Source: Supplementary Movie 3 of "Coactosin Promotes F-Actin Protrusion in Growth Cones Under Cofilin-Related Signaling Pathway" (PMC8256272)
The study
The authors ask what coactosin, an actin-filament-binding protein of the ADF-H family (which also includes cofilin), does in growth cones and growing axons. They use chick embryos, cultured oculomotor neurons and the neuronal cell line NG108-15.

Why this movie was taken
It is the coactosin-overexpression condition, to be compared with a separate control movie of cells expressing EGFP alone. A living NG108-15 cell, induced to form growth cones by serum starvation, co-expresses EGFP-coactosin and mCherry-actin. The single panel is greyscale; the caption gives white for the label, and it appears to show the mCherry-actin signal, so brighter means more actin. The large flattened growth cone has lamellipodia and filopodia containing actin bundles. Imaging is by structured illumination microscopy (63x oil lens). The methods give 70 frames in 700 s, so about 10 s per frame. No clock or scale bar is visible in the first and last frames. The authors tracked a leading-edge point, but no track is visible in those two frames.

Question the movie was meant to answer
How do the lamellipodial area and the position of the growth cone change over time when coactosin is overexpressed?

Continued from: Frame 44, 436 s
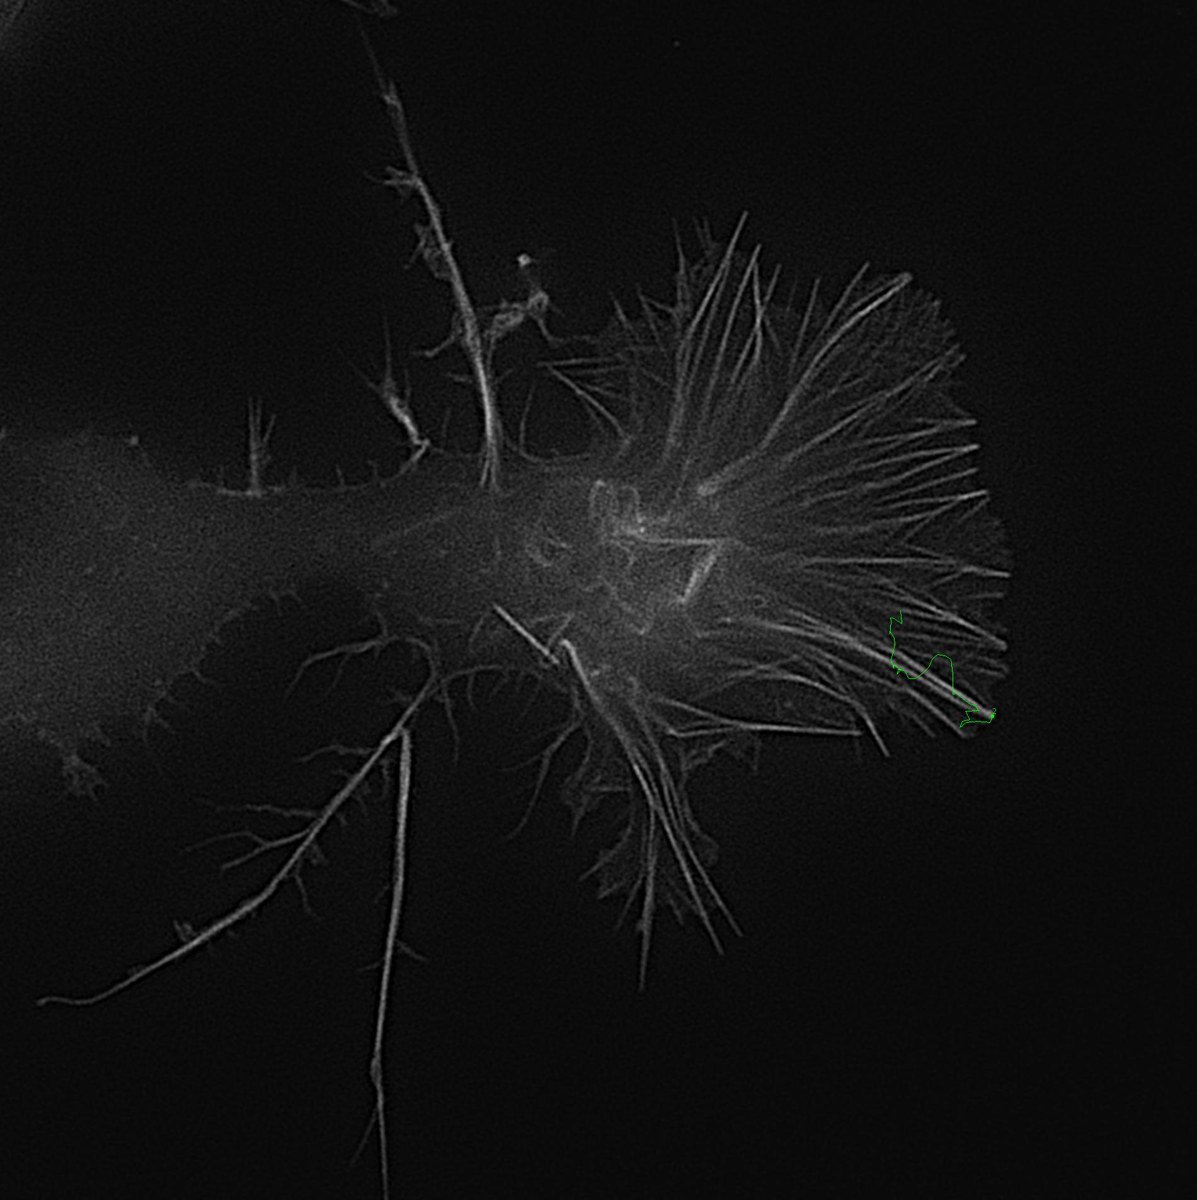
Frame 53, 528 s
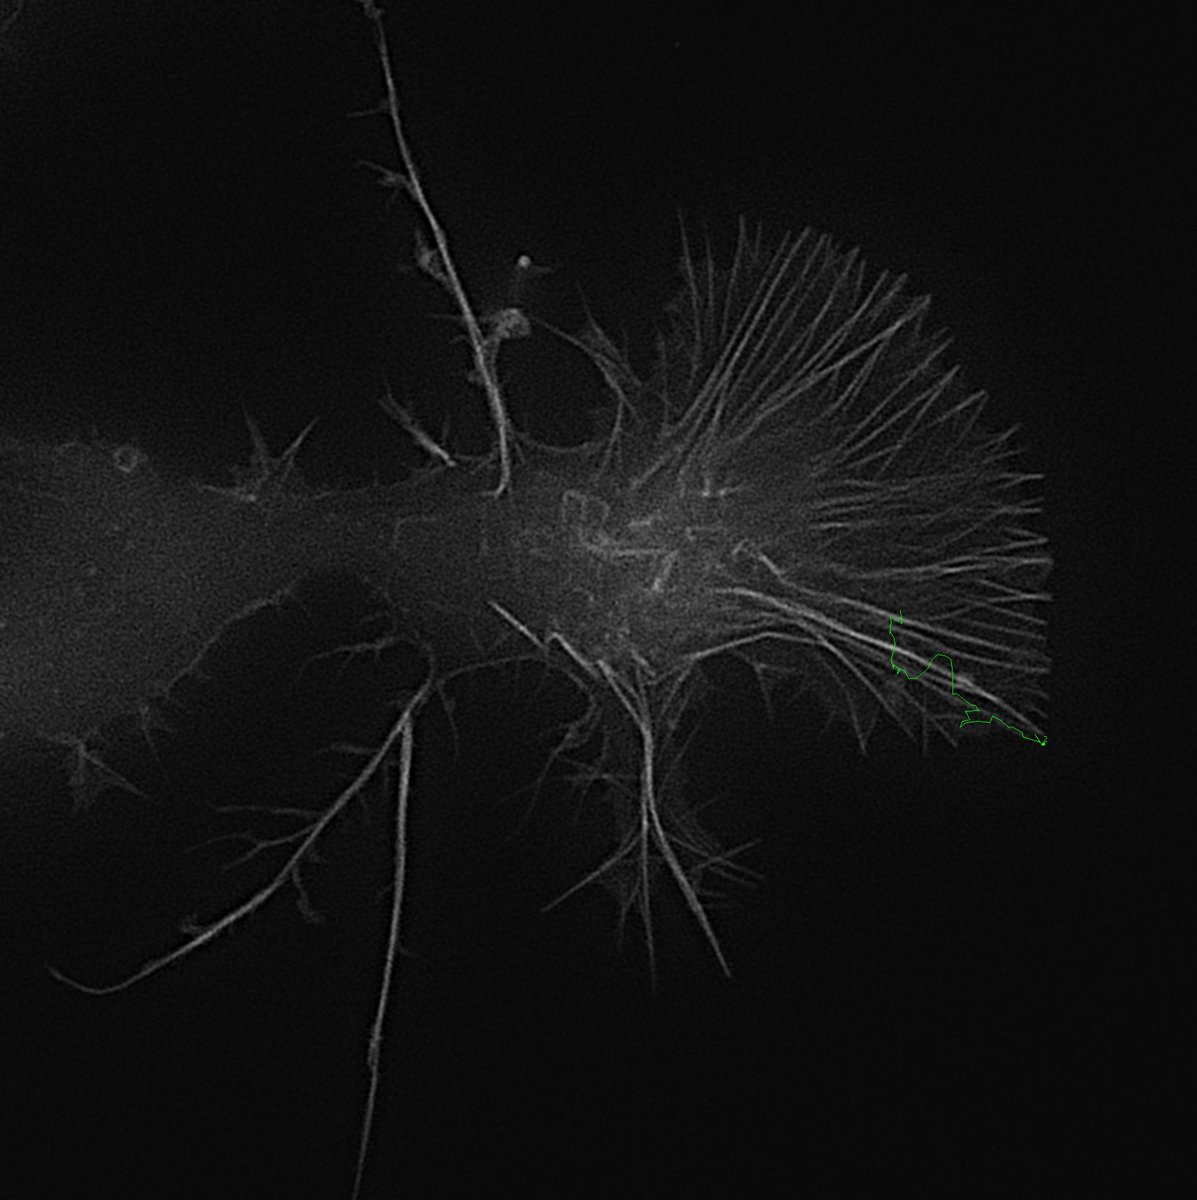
The growth cone makes its fastest advance so far, while its rear margins withdraw on both sides. Assembly exceeds retraction across the distal edge, whose middle surges by about 2 µm between 436 and 487 s and then nearly stalls. The tracked tip, after wavering, now moves steadily outward with it. The shoulder's distal margin rounds out, with more regularly spaced ribs, but its flank side gives up the veil gained earlier.

The lower lobe's sheaf narrows into a stalk of one or two thick bundles, and the veil joining it to the front retreats into a concave edge. Crosslinking and myosin tension could do both. At the lobe's tip, new filopodia splay apart, so local assembly continues there.

Near the central domain, the severed rods drift inward at roughly 2 µm per minute and dim, consistent with disassembly or loss of focus. The upper bundle's blunt end separates as a short fragment by 467 s, and another bundle's inner end hooks from about 487 s, so bending and breakage recur during fast protrusion. Coactosin's contribution still needs the control.

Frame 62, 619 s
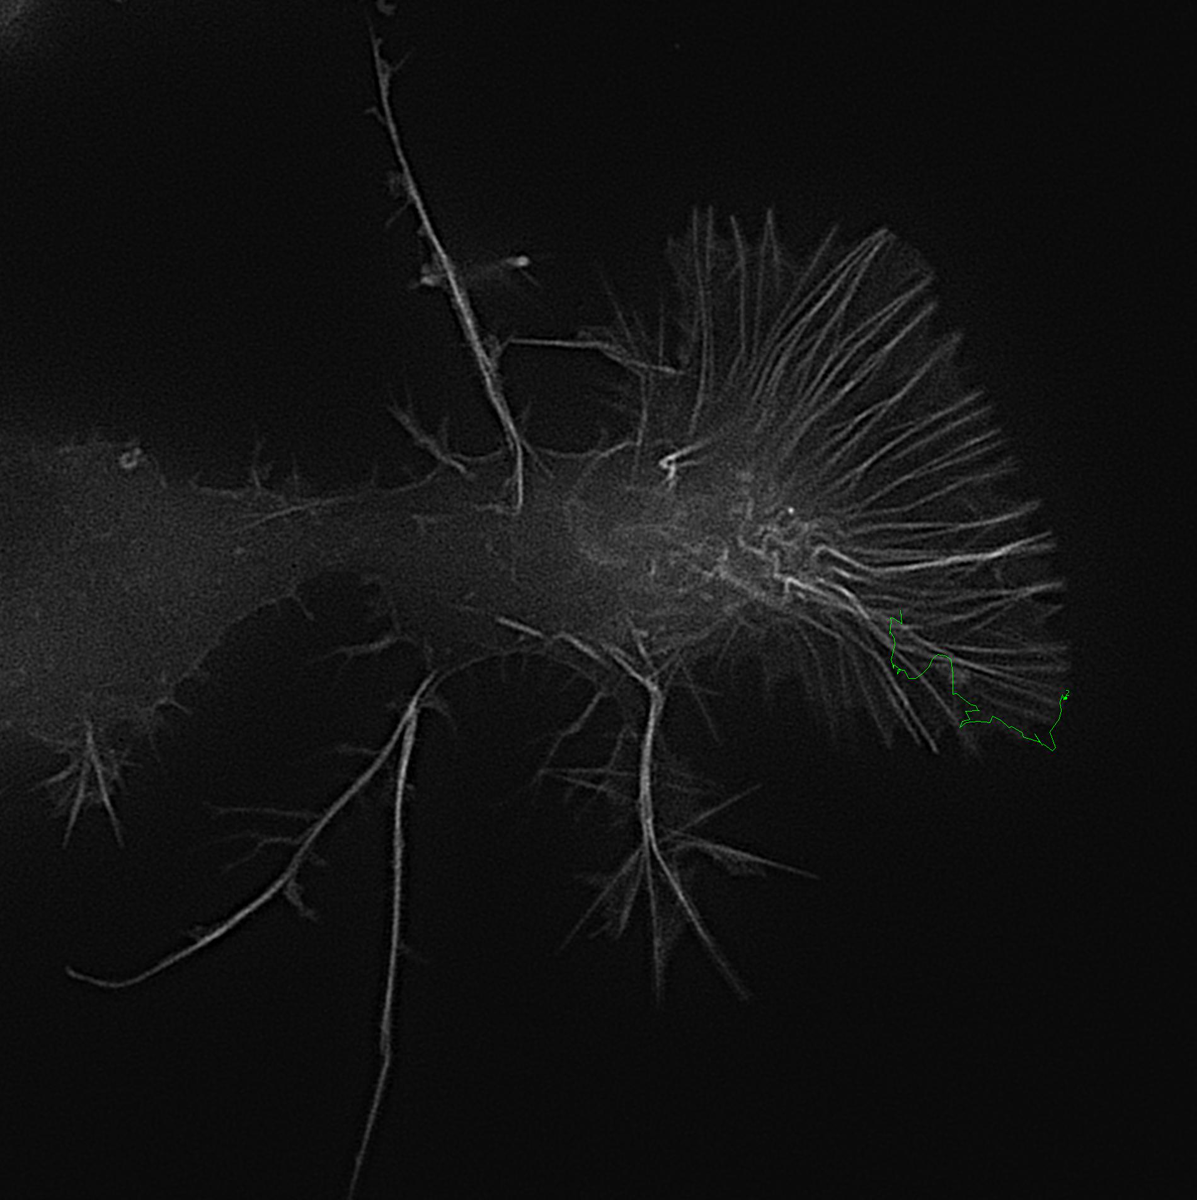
The growth cone gains little distally while many actin bundles crumple together where they meet the central domain. Inner ends of the shoulder and mid-front bundles travel inward until about 568 s, then slow or stall and fold: one becomes a compact knot, others tight zigzags and loops by 609-619 s. The bundle behind the tracked tip kinks similarly from 588 s. Probably retrograde flow keeps feeding shafts into a slower or more resistant zone, with myosin adding compression; sharper focus late may exaggerate the knots. The rods severed earlier largely disappear, consistent with disassembly or focus loss.

The concave margin between lobe and front, previously retreating, now fills with fine, closely spaced ribs, suggesting fresh edge assembly. The shoulder also extends long ribs and veil near the flank, where a curved strand straightens as if pulled taut. The lobe loses veil but lengthens several filopodia. The tracked tip turns back along the margin, again misrepresenting area change. Coactosin's role remains unresolved.

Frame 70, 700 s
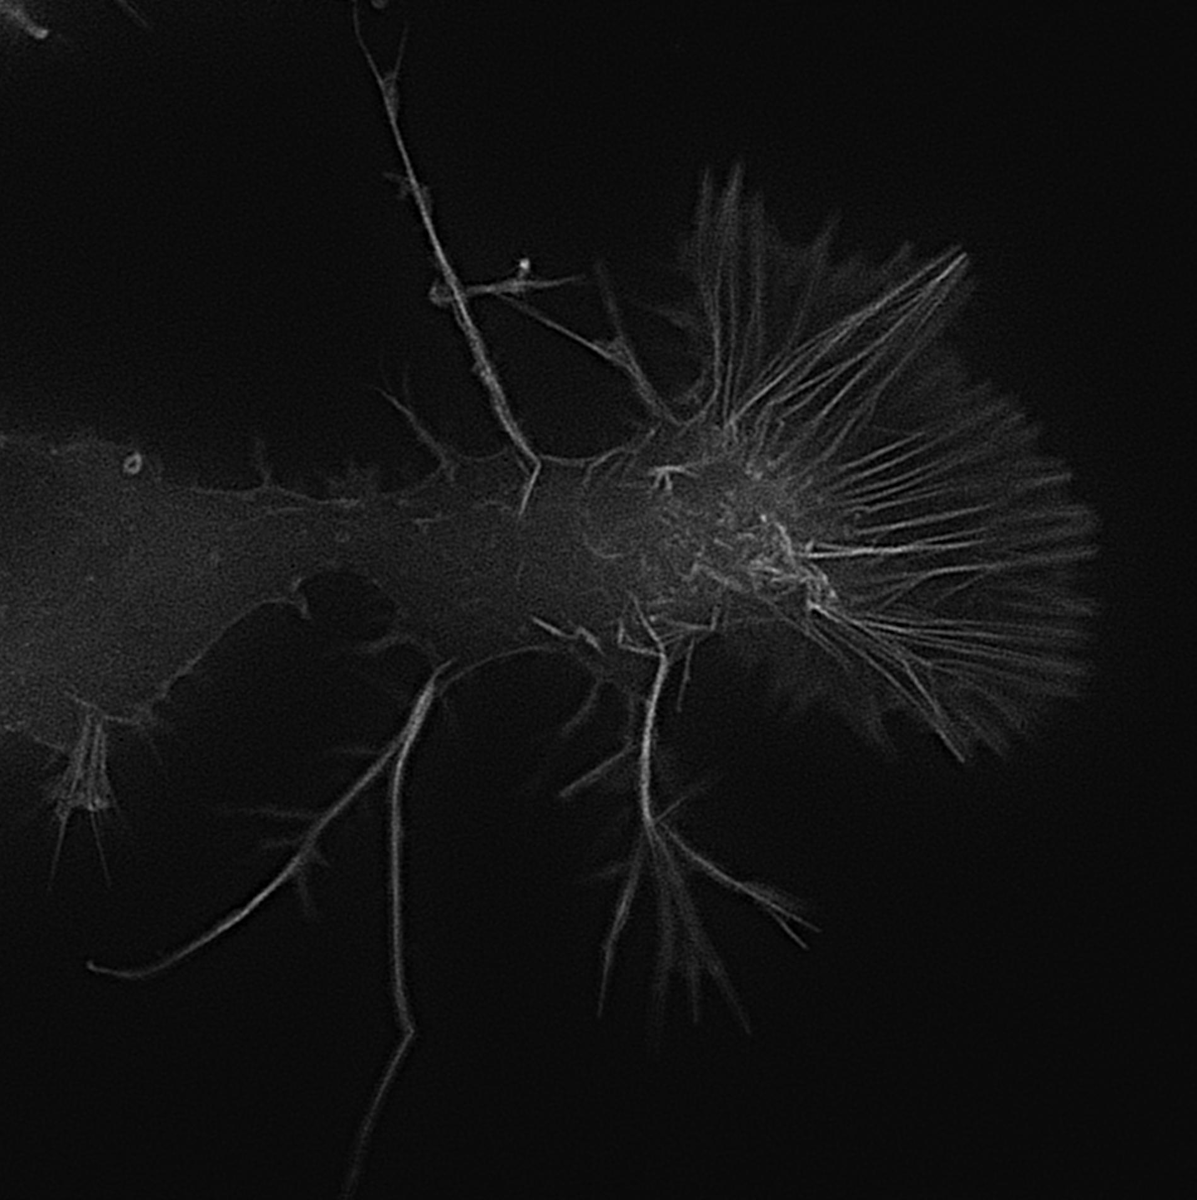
The growth cone ends with a renewed distal advance, about 1-2 µm by 660-670 s and slightly more by 700 s, while its ribs gather into fewer, focused bundles. The kinked bundle behind the tracked tip is drawn inward by about 2 µm in the last 40 s and folds into a compact actin knot, on which the lower-front ribs converge by 690-700 s. Neighbouring shoulder ribs also pack together, first at their inner ends, then at their tips by 690-700 s. Retrograde flow, crosslinking and myosin contraction together probably explain this.

The shoulder loses its veil on the flank side, leaving a concave margin and a joined strand, and thins between its converging ribs. Dim veil still reaches past the sharp bundles along the front. From about 660 s the front, the lobe and the lower flank blur together while the central knots stay sharp, so focal drift is more likely than ruffling alone, and the last extra advance and late area are uncertain. The fine ribs beside the lobe fade at the same time although their veil persists, so their loss is not established.

Overall, the front advanced despite continual inward actin transport and regional retraction. This is compatible with coactosin supporting protrusion, but one cell cannot prove it.

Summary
Growth cones move by assembling actin at the front, carrying it rearward and dismantling it near the central domain. This one began as a broad fan of bundles joined by lamellipodial veil. Its distal front advanced about 12 µm by 700 s, some 1 µm per minute and more than half the fan's initial radius, with stalls (about 365-426 and 540-630 s) and surges (436-487 s and after 640 s). The upper shoulder built ribs and veil from about 90 s but repeatedly lost its flank side. The lower lobe moved outward by 183 s, then lost its rear side and narrowed into a stalk with splayed filopodia.

Bundles travelled inward at roughly 2-5 µm per minute, bent and broke, most clearly from 233 to 436 s, and crumpled into knots from 568 to 700 s. This fits retrograde flow with severing, probably aided by myosin, which is known to sever bundle roots in other growth cones (PMC3281045). The zone of folded fragments moved forward with the front. Behind it, a narrower neck lengthened, so the whole growth cone translocated rather than just stretching its edge.

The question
Partly. Position changed clearly: the distal margin lies progressively farther out at 183, 345, 528 and 700 s. Area changed less simply. The ground covered beyond the starting central domain grew by about 40%. But cell area beyond a fixed line at the base, without the flank bundles, rose only about 10-15% by 183 s, stayed level to about 528 s, then fell back before an uncertain, defocused rise. The front and shoulder gained veil while the lobe and flank margins lost it. The tracked point moved a net 11-12 µm before its trace ends at about 670 s, but it often slides sideways and cannot report area.

In the EGFP-alone movie, the growth cone stays in place: the middle of its front ends slightly behind its start, neighbouring sectors push out, area changes by about 5%, and the tracked point mainly slides along the margin. The contrast favours coactosin promoting advance, but it is one cell against one, so replicates are needed.

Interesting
First, actin bundles separate at sharp bends (notably 386–426 s), suggesting that curvature promotes severing. I am moderately confident of the association, but not of the cause. Bundles also kink sharply in the EGFP control, so bending does not require excess coactosin. In the two-colour movie of this same growth cone, coactosin lines the bent bundles, rods and knots, yet breakage proceeds. Myosin inhibition or cofilin depletion would test the cause.

Second, in that two-colour movie coactosin trails actin at the edge: from 91 to 345 s its ratio to actin within about half a micron of the margin is roughly half that 3-5 µm behind. It seems to join filaments after they assemble. Slight delay between the two channels may exaggerate the outermost step. This suits stabilising older filaments against cofilin (PMC3890291) at least as well as acting on growing ends, but that is a guess. Cofilin imaging and single-molecule tracking could separate the two.

Third, the fragment zone moves forward with the front, while the bases of the main flank bundles stay nearer the neurite. Disassembly could be coupled to advance as the neck consolidates into new neurite. The movement is fairly clear; the coupling is a guess. Microtubule labelling and actin speckle tracking could test it.

Fourth, the lower lobe changes from lamellipodium to a filopodium-bearing stalk while the front keeps its veil. Branched assembly may be lost locally as bundling or tension persists. I am confident of the change in form, not its cause. Local Arp2/3 inhibition with fascin and adhesion reporters would test it.

